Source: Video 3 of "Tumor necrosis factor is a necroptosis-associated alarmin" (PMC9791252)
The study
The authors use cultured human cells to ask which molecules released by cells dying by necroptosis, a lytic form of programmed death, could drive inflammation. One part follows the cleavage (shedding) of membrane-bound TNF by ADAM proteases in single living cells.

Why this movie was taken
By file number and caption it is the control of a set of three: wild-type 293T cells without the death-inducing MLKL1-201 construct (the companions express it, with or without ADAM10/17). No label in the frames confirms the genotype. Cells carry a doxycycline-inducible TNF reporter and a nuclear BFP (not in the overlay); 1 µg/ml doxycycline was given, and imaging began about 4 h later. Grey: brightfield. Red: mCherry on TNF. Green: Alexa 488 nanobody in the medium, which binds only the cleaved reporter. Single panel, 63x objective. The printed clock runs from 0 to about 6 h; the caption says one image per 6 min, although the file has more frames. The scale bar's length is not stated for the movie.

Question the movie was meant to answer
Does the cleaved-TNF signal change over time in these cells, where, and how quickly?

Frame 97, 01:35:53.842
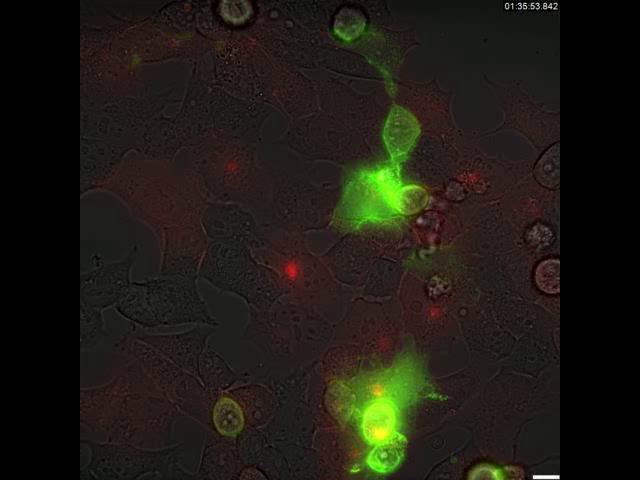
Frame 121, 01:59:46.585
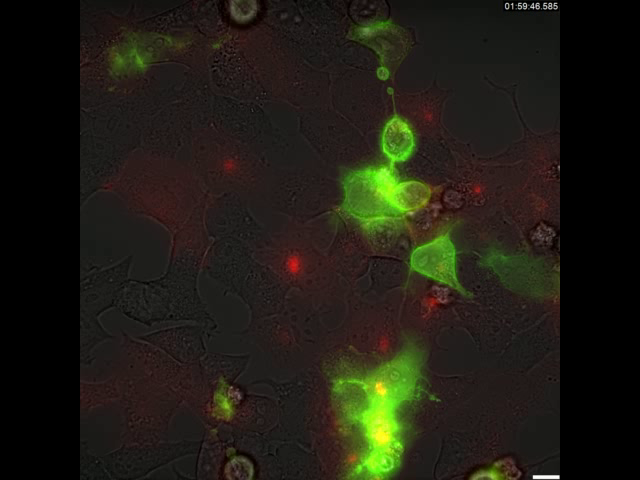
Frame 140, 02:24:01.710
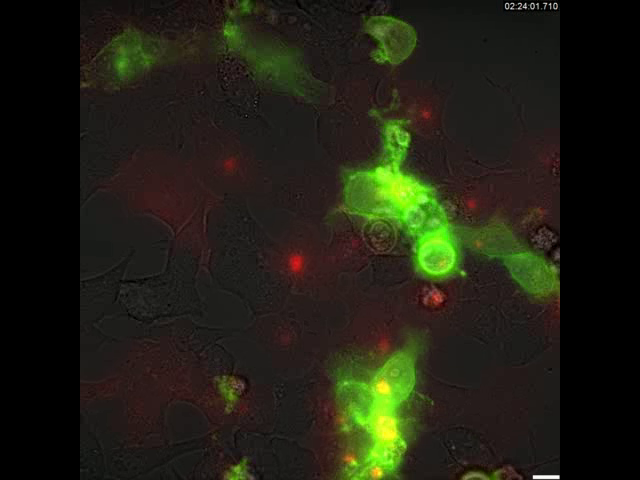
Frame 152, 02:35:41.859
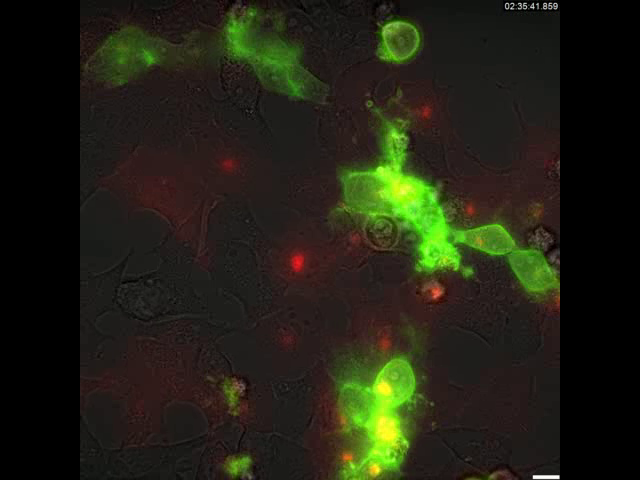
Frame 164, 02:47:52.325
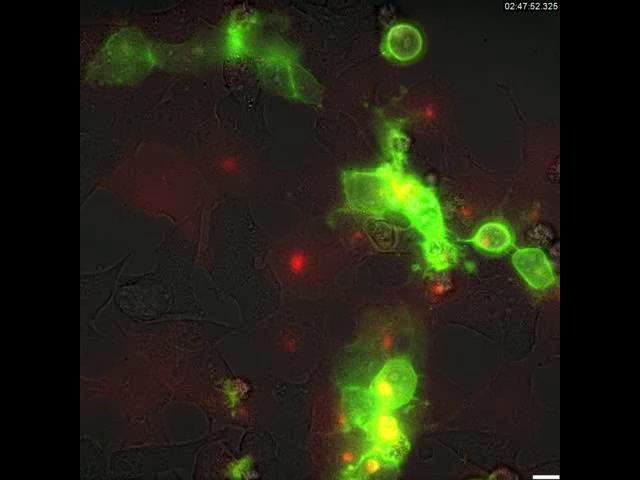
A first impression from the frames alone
Cleaved TNF covers flat cells 35-50 min or more before they round and rupture. In three separated places a flat, outwardly intact cell gains surface nanobody, then sharpens its rim, rounds and abruptly loses its refractile edge. Shedding therefore comes before visible lysis and is not produced by it. In other cells, phosphatidylserine exposure drives ADAM17 shedding (PMC4866515) and necroptotic cells expose it before rupture (PMC5501695). The cleaved-TNF signal could thus be an early sign of commitment to death. Apoptosis or reporter stress could give the same order, and causality is not shown.

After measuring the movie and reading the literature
TNF is cut before dying cells burst
In 7 of 7 labelled cells seen to collapse, cut TNF appeared on the cell about 25 to 140 minutes earlier (in 4 of them while still flat), but this is the paper's own published result, and the movie filed as the 'control' appears to be the death-induced sample.

First, what is missing: the movie carries no permeability dye, annexin V or caspase sensor, so it shows shape and label, not lysis or cause. The cells are a hand-picked set.

Within that, the label comes before collapse in 7 of 7 nanobody-positive cells seen to collapse. It comes on while the cell is flat in 7 of 10 positive cells, and the full order claimed (flat, positive, round, collapse) holds in 4 of 10. The clearest are the chain spindle cell (onset about frame 67, rounded 121, collapsed by 127) and the triangular cell (97, 133, 151). Upper-left cells lag up to about 140 min. The cell above the lower cluster rounds after its rise but keeps a green rim to the end, so only 2 of the 3 named cells fit fully.

Several cells speak against a strict rule. One cell of the central pair rounds before its rim lights up, its partner and the lower-left cell contract as weak signal appears, and two cells collapse with no nanobody at all, perhaps lacking reporter. Shedding thus precedes collapse in labelled cells, but not always rounding. Background is flat and onsets are unsaturated.

The first reader, guided by the caption, took this as a control. Figure 5A's WT MLKL1-201 panel is this movie's lower cluster, and Figure 5C's exemplary MLKL1-201 cell is its triangular cell. Video_1 matches the knockout panel and shows no nanobody although cells die. Video_2 is by elimination the control; I could not match its panel. The files therefore appear to be numbered differently from the caption.

So relabelled, the finding is the paper's own conclusion: C-tag precedes annexin V by a mean 24 min and PI by 53 min, and living cells shed TNF before rupture. That answers most of the proposed test and argues against phosphatidylserine as the decisive trigger, with the authors' caveat about exposure below detection. The S4 images themselves I could not open; I rely on text and legend.

Commitment to death is not supported as a rule: 3 of 10 positive cells had not collapsed by the end, one still flat after more than 3.5 h, control-like cells stay positive, and one control-like cell shows the order before a blebbing death.

Verdict: partly confirmed, already in the source paper, low interest. The useful by-product is the apparent mislabelling of the supplementary videos.

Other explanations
1. Nanobody enters through already leaky membranes: ~5-8%. For: no dye in the movie. Against: flat cells 4 of 4 signal 54-140 min before collapse, and the paper's PI follows C-tag by a mean 53 min.
2. PS exposure triggers the shedding (first reader's suggestion): ~15%. For: PMC4866515, PMC5501695. Against: the authors measured C-tag first, by a mean 24 min before annexin V, and leave open PS below detection.
3. Unrelated death (apoptosis, reporter stress) in positive cells: ~15% for some cells. For: 1 blebbing control-like cell; 2 cells in this movie die without signal. Against: strong green is far commoner here (20% of area) than in Video_2 (6%).
4. Signal marks commitment to death: not supported as a rule. 3 of 10 positive cells had not collapsed by the end, 1 of them still flat after >3.5 h; control-like cells stay positive without dying; lag to collapse ranges ~25-140 min.
5. Brightening from rounding or refocus: cannot explain onset in the 7 flat cells; may explain much of the later crisp rim, and part of the signal in (h)-(j).
6. Glare from neighbours: affects (c), (e), (h); not (a), (b).

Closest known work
Nearest: PMC9791252 (source, opened): same cells, same order, with annexin V and PI. Nothing of the finding is left as new. PMC7939438 (opened, passages): C-tag TNF reporter and live ADAM-dependent shedding in HEK293T; no necroptosis in the passages read. PMC9881343 (opened, passages): MLKL activation leads to ADAM shedding; no single-cell order in the passages read. PMC4866515 (opened, passages): PS exposure required for ADAM17 shedding; the source's measured order argues against it as the decisive trigger. PMC5501695 (opened, passages): necroptotic cells expose PS before permeabilisation; no TNF cleavage in the passages read. PMC12589612 (not opened, search abstract only): ADAM shedding of tissue factor in necroptosis.

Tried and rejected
Treating 361 frames as independent (about 61 real). Pixel registration of figures to movie: files not in the sandbox, so matches are by eye. Matching Fig 5A's control panel to Video_2 failed. Fig S4 images could not be opened. Fixed ROIs lose moving cells after rounding (Video_2 cell after frame 241), so they serve for onset only. First ROI run failed for memory. The stronger claim that nanobody always precedes rounding was tested and dropped.

